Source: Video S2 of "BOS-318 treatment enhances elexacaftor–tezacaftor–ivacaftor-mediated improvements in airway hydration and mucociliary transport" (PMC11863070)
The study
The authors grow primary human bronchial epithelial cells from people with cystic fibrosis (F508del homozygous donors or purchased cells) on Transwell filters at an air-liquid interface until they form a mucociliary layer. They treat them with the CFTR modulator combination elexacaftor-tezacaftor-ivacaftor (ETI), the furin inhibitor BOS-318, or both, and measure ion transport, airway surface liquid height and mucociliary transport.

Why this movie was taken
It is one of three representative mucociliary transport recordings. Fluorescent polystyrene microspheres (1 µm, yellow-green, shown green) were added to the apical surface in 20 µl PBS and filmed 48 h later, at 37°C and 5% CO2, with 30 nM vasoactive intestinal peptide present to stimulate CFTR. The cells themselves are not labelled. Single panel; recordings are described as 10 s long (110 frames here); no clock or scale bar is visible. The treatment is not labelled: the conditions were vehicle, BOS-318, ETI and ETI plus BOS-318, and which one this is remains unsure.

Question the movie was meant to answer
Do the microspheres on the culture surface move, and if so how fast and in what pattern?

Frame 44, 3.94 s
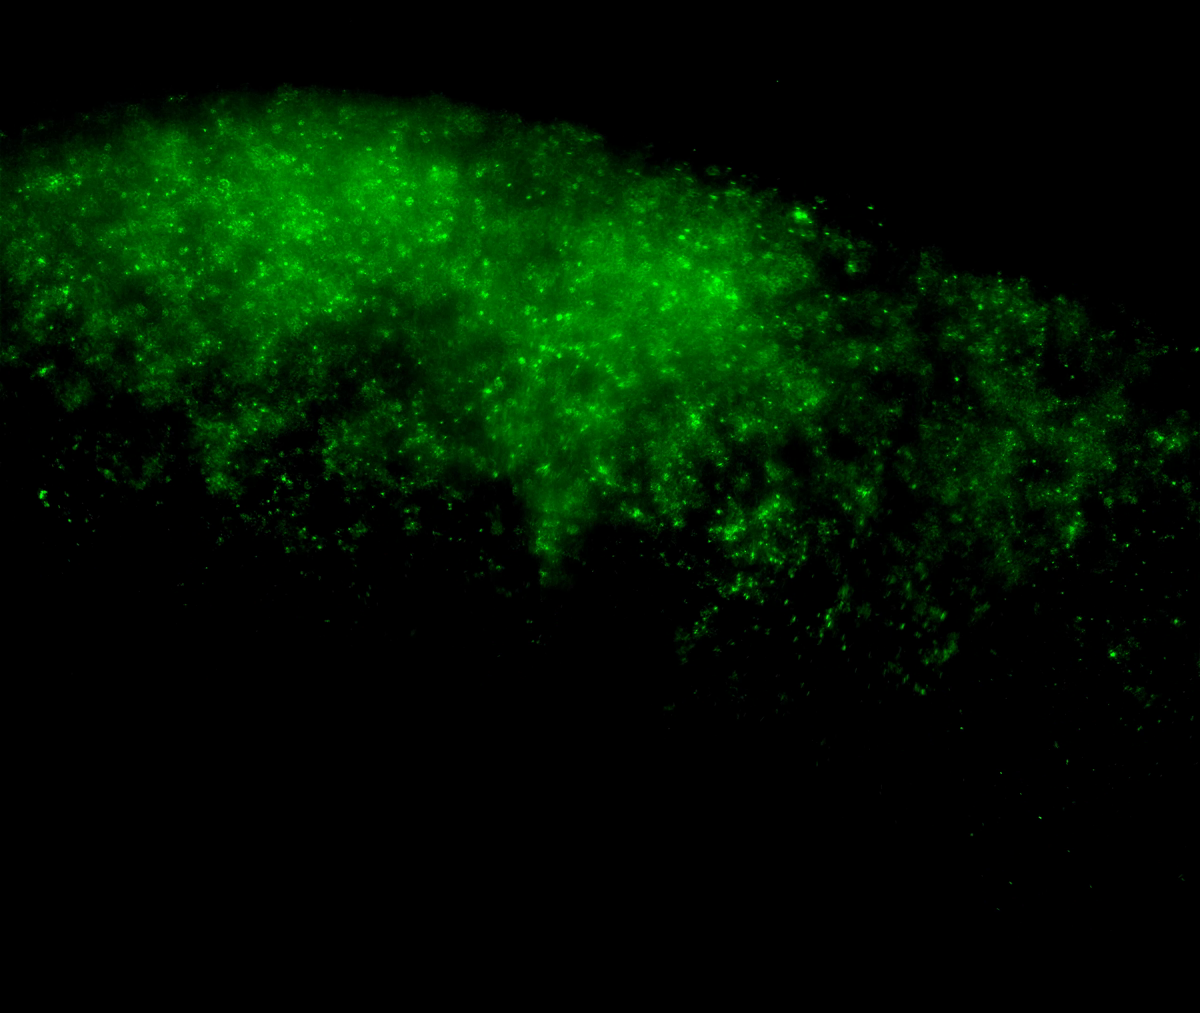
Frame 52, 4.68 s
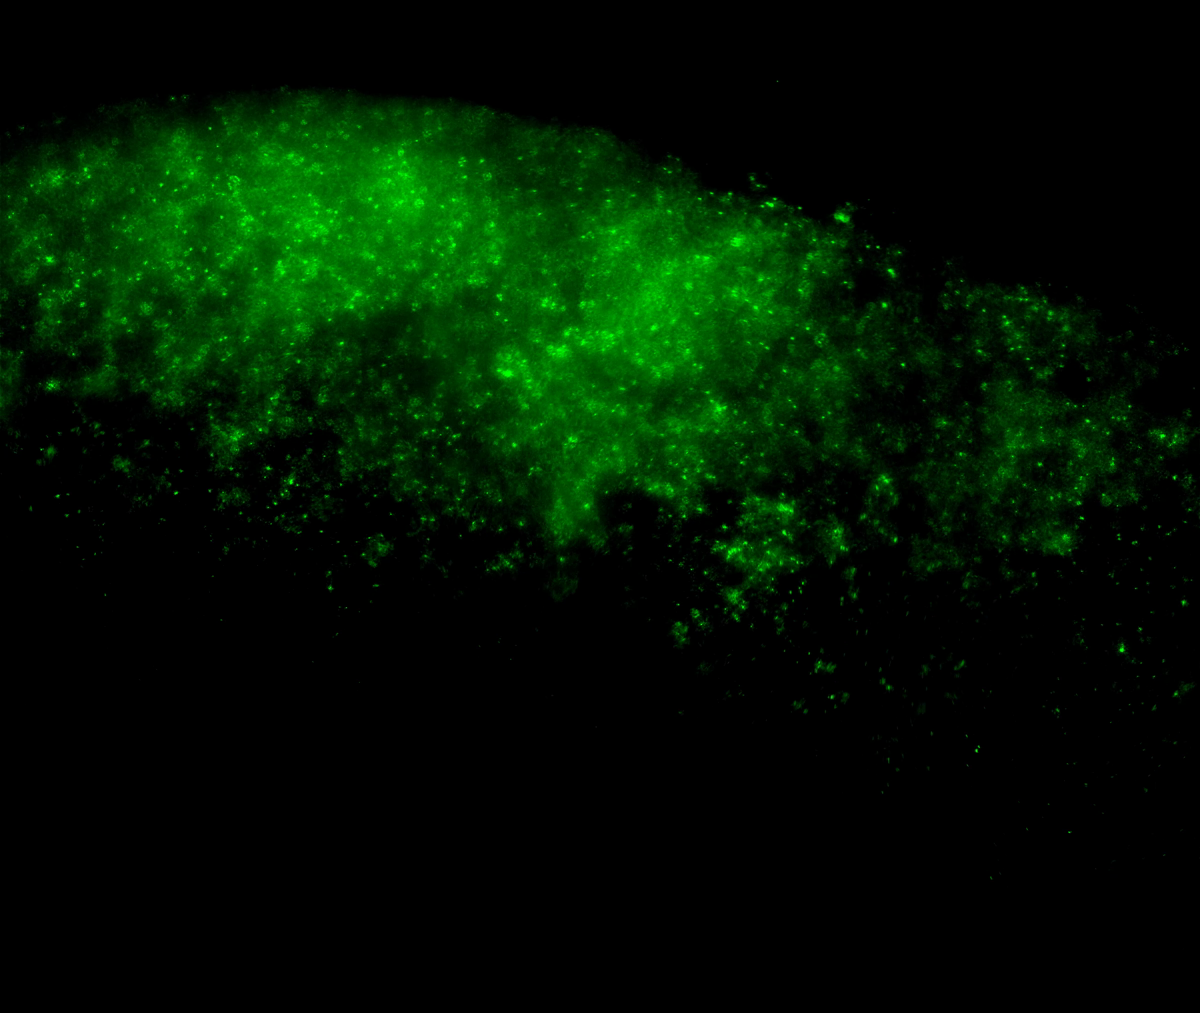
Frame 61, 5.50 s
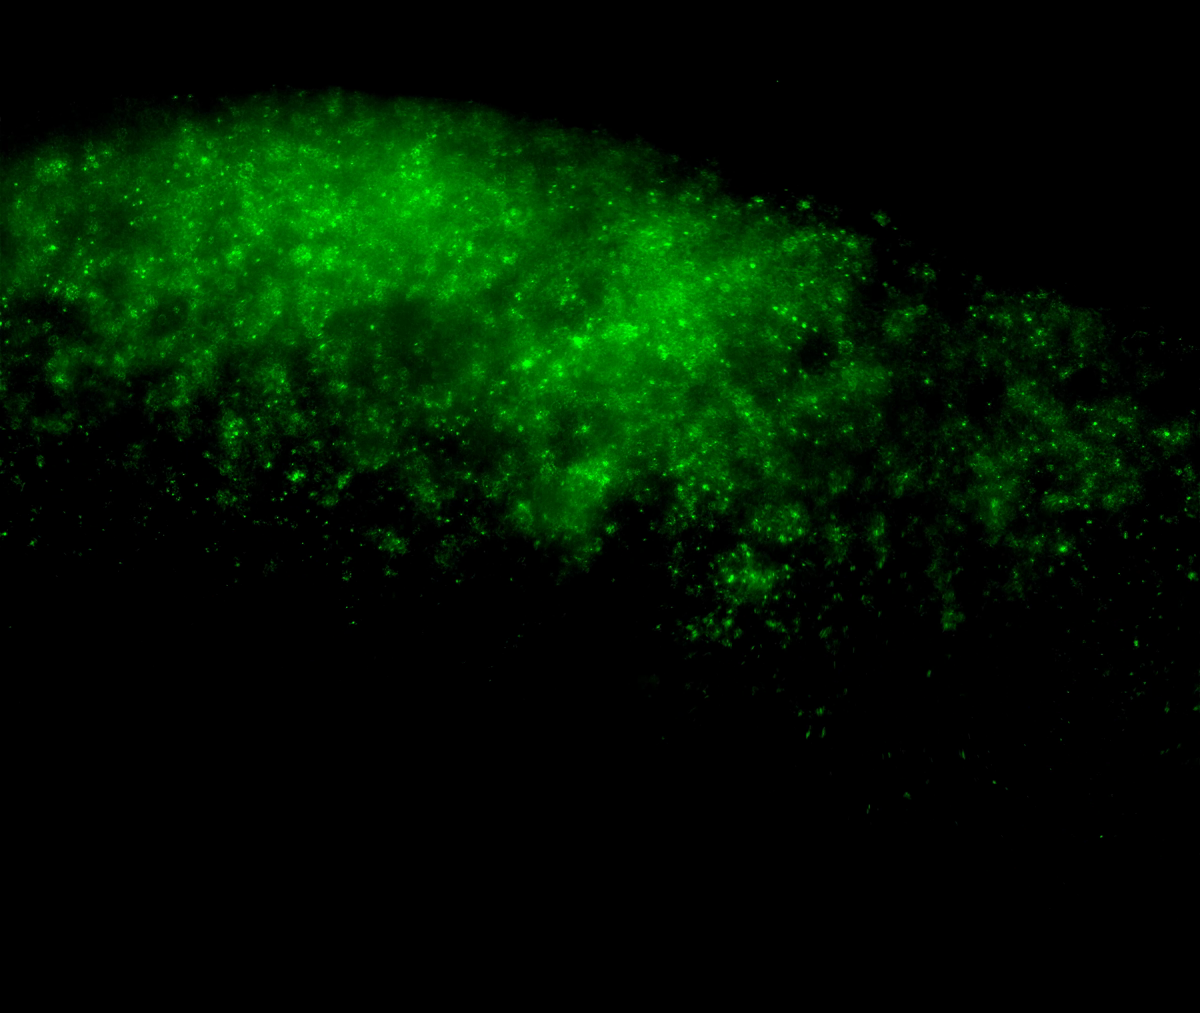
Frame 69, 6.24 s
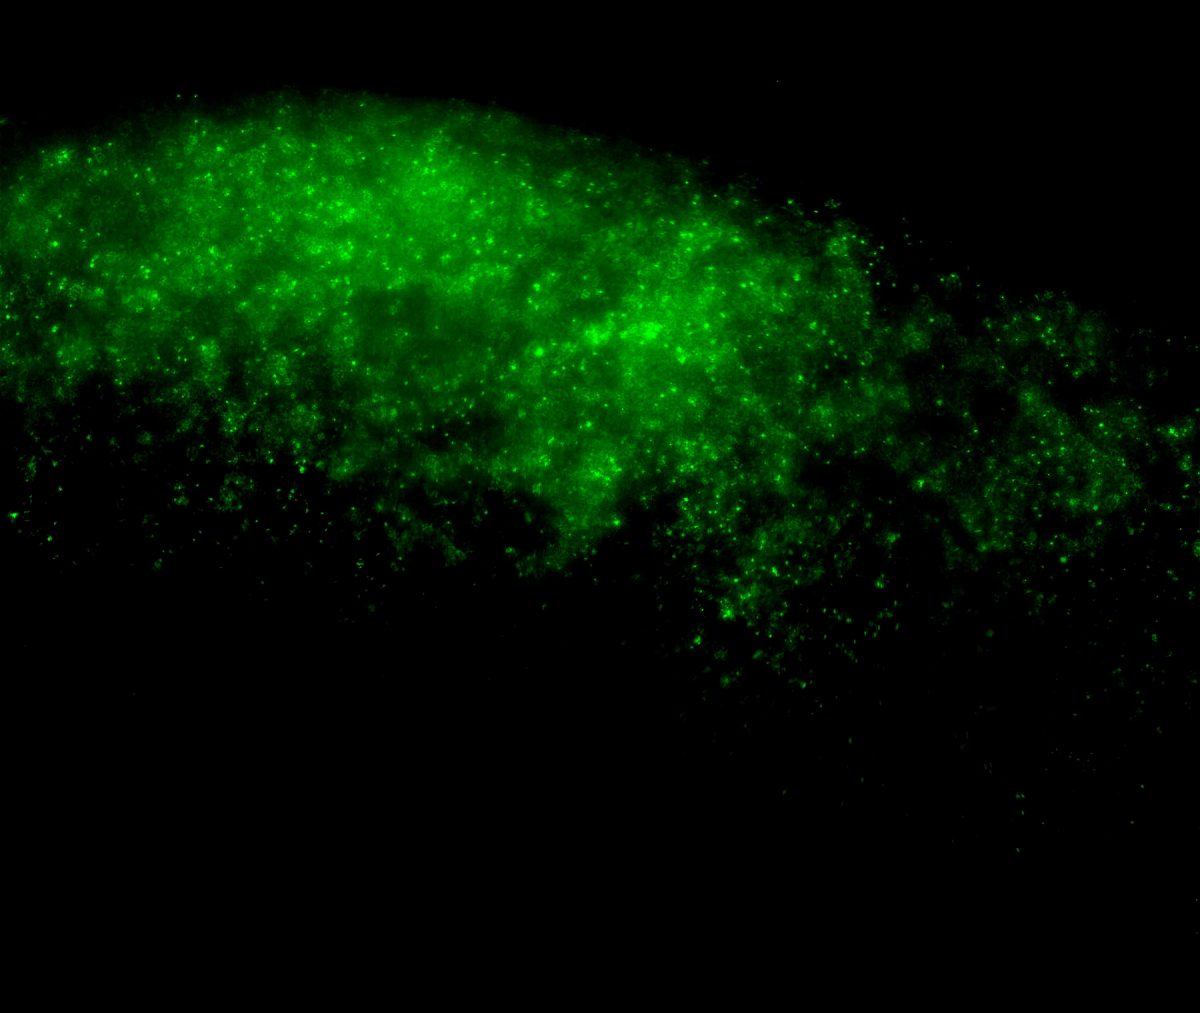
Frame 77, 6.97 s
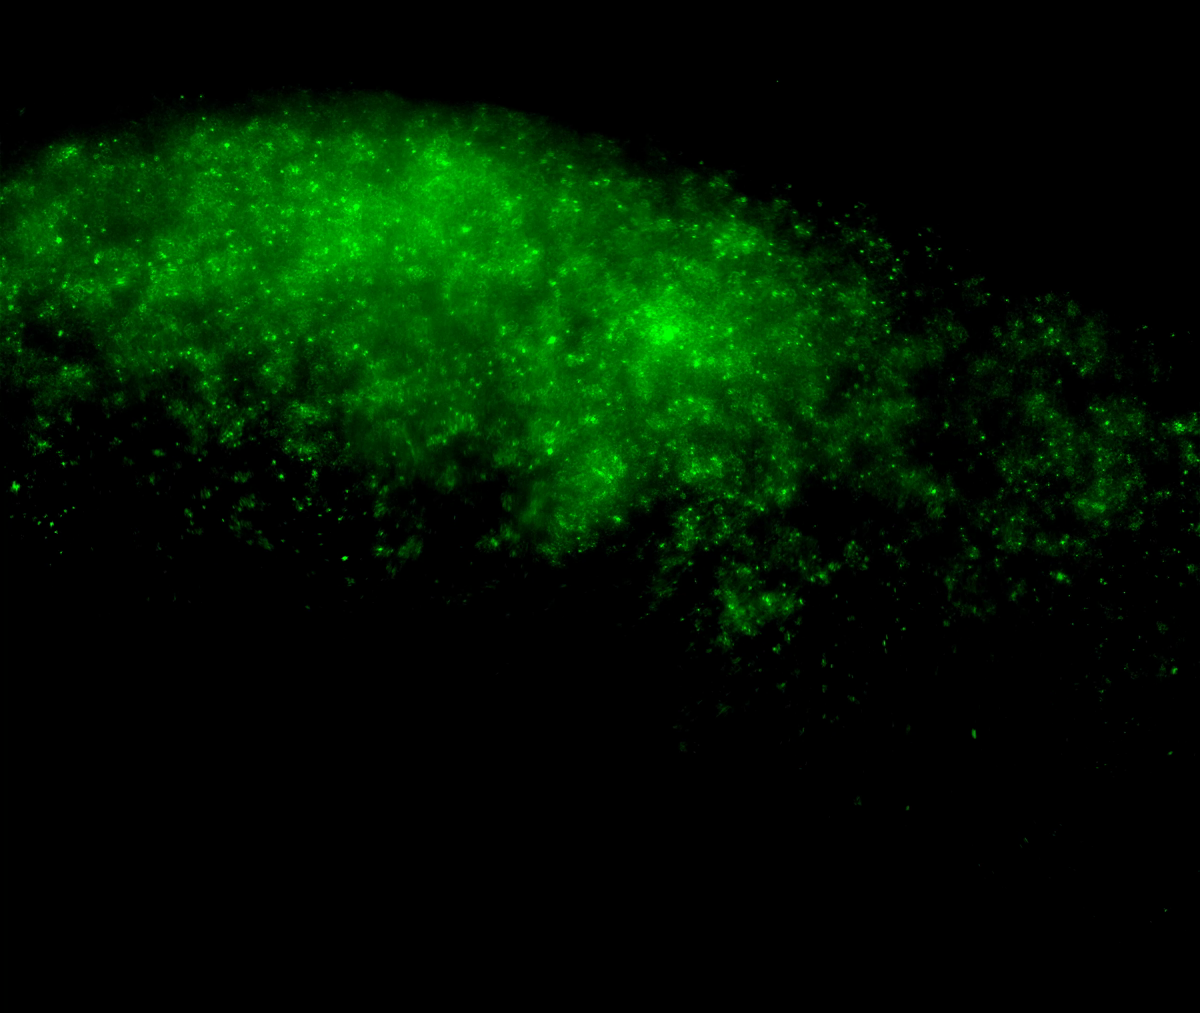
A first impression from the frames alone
The reversal appears to spread upstream, against the direction of transport. Seen: the inner edge beside the mass is already rising by 3.94 s. The left part is almost at rest just before 4.68 s, then joins the rightward motion, and climbs by 5.50 s. The rising stream lies farther left at 7.71 s. Inference: a change carried passively with the beads would move right with the mass, so leftward spread suggests a pull transmitted through linked mucus, the advancing mass recruiting gel behind it. That would make mucus a mechanical coupler between distant ciliated patches. A vortex pattern shifting for other reasons could look the same.

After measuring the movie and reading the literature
Mucus turning point moves upstream, then flips together
In one ten-second movie of bead-filled mucus on drug-treated cystic fibrosis airway cells, the place where beads turn from moving down to moving up the image travelled backwards against the flow for about three seconds, but most of the area further upstream then turned almost at once and later turned back, so a pull spreading upstream through the mucus is possible but not shown.

The main limit comes first: this is one culture in one ten-second movie, labelled ETI alone, with cilia and mucus unlabelled. No test of cause can be run on it. I take the bead-filled band to be mucus.

The first reader saw a change from downward to upward motion spread upstream and proposed that a moving mass recruits linked gel behind it. Half of the observation holds. Between x=600 and x=400 the turn moves left from frame 9 to 42, in 8 of 8 image rows, at about 7 px/frame (5-9), while material moves right at about 1-2 px/frame. Eighty-seven beads tracked without the velocimetry turn in the same order (x 360-600). The method recovers a known shift and reads zero in the static vehicle movie. It is not noise, and the mass does not simply carry the change along. Two columns further right, at x=640 and 680, do not fit the order.

The other half fails. From x=80 to 360 only 1 of 8 rows has a leftward order, 4 have none and 3 have a rightward one; nearly everything turns around frame 47. At the extreme left the evidence is mixed. The edge turns first in four upper rows, but the order is leftward in three lower rows, nearer the inner margin that the reader watched. The left part also turns down again at about frame 67-78, without a reliable direction, and up at about 101-105, slightly rightward in 7 of 8 rows.

I favour an unsteady, meandering flow with vortices (about 55%). Streaks sink, curve and rise through a trough. Vortex centres appear in 12 of 18 time windows, one drifting left later on, but none was found at frames 19-36, during most of the front. A sparse far-right patch stalls and restarts within about two frames of the left, although that is a single event.

Mechanical coupling keeps about 25%. Before the flip the mass moved at 4.5 px/frame, the left was nearly still and the joint was stretching; in-plane flow does not balance this stretch at frames 37-45. A stiff sheet could pass tension too fast to resolve. The lagged correlation is uninformative.

Neither other movie repeats it (0 of 2). The paper's text, Figs 1-3 and Fig S1 give currents, liquid heights and mean speeds only. The nearest opened paper, PMC5799192, reports swirls on bronchial cultures; PMC9060506 reports elastic recoil in CF pigs. What may be new is only the upstream-moving turning point. Replicates, imaged cilia and a reducing agent would decide its cause.

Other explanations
1. Pull transmitted upstream through linked mucus (about 25%). FOR: the front outruns and opposes the beads in 8 of 8 rows; stretching du/dx at the joint reaches about 0.014/frame at f37-45 while the mass moves at 4.5 and the left at about 0; the left then speeds up to 1.5 as the mass eases to 3.5; three lower rows at the far left keep the leftward order. AGAINST: near-simultaneous flip over x 80-360; upper-left edge first; two later reversals, neither led leftward overall; far-right patch restarts at the same time. At f73-99 du/dx and dv/dy nearly cancel (0.0134 and -0.0135/frame), as in in-plane flow, but at f37-45 they do not (0.0139 and -0.0055), so stretching or out-of-plane motion remains possible then. The lagged correlation keeps rising to its limit (0.60 at +20) and is within its null: uninformative. A stiff sheet could pass tension too fast to resolve.
2. Fluctuating ciliary drive or out-of-plane change (about 12%). FOR: total brightness rises 18.4 to 22.9 and joint brightness 88 to 129: inflow, crowding or focus. Untestable here.
3. Passive carrying with the mass (under 4%). AGAINST: front and material move in opposite directions.
4. Stage or camera shift (under 3%). AGAINST: velocity change differs in size and sign across the field. A small common part cannot be removed because no static spot was found.
5. Tracking artefact (under 2%). AGAINST: synthetic shift, static movie, two windows, three smoothings, independent tracks.

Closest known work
PMC5799192 (opened, keyword passages), the nearest: bronchial cultures with circular mucus and bead flow, clockwise and counterclockwise swirls together, mucus often turning like a rigid body. Same: vortices and sheet-like motion. Left as new: a turning point that moves upstream within seconds; the passages I read do not describe one.
PMC9060506 (opened, keyword passages): in CF pig airways microdisks abruptly recoil; retrograde motion was largely eliminated by TCEP, attributed to elastic gland mucus strands. Same: elastic mucus reversing particles over distance. Differs: in vivo, centimetres, anchored strands, recoil along the airway.
PMC4975472 (abstract only): model of viscoelastic axisymmetric swirling mucus in cultures. PMC7242329 (abstract only): hydrodynamic effects on ciliary-beat organisation. PMC10661087 (abstract only): mucus strands turned by sticking to threads.
Seven searches were run; absence from them is weak evidence.

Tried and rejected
My earlier statement that the second reversal runs downstream was dropped: 5 of 7 rows rightward, bootstrap includes zero. My statement that the whole left edge turns early was narrowed to the four upper rows. Passive carrying, stage shift, splices and tracking artefact were rejected. Lagged correlation was uninformative. A single travelling mode was rejected: four modes hold 0.88 of the variance. No static spot for drift was found.

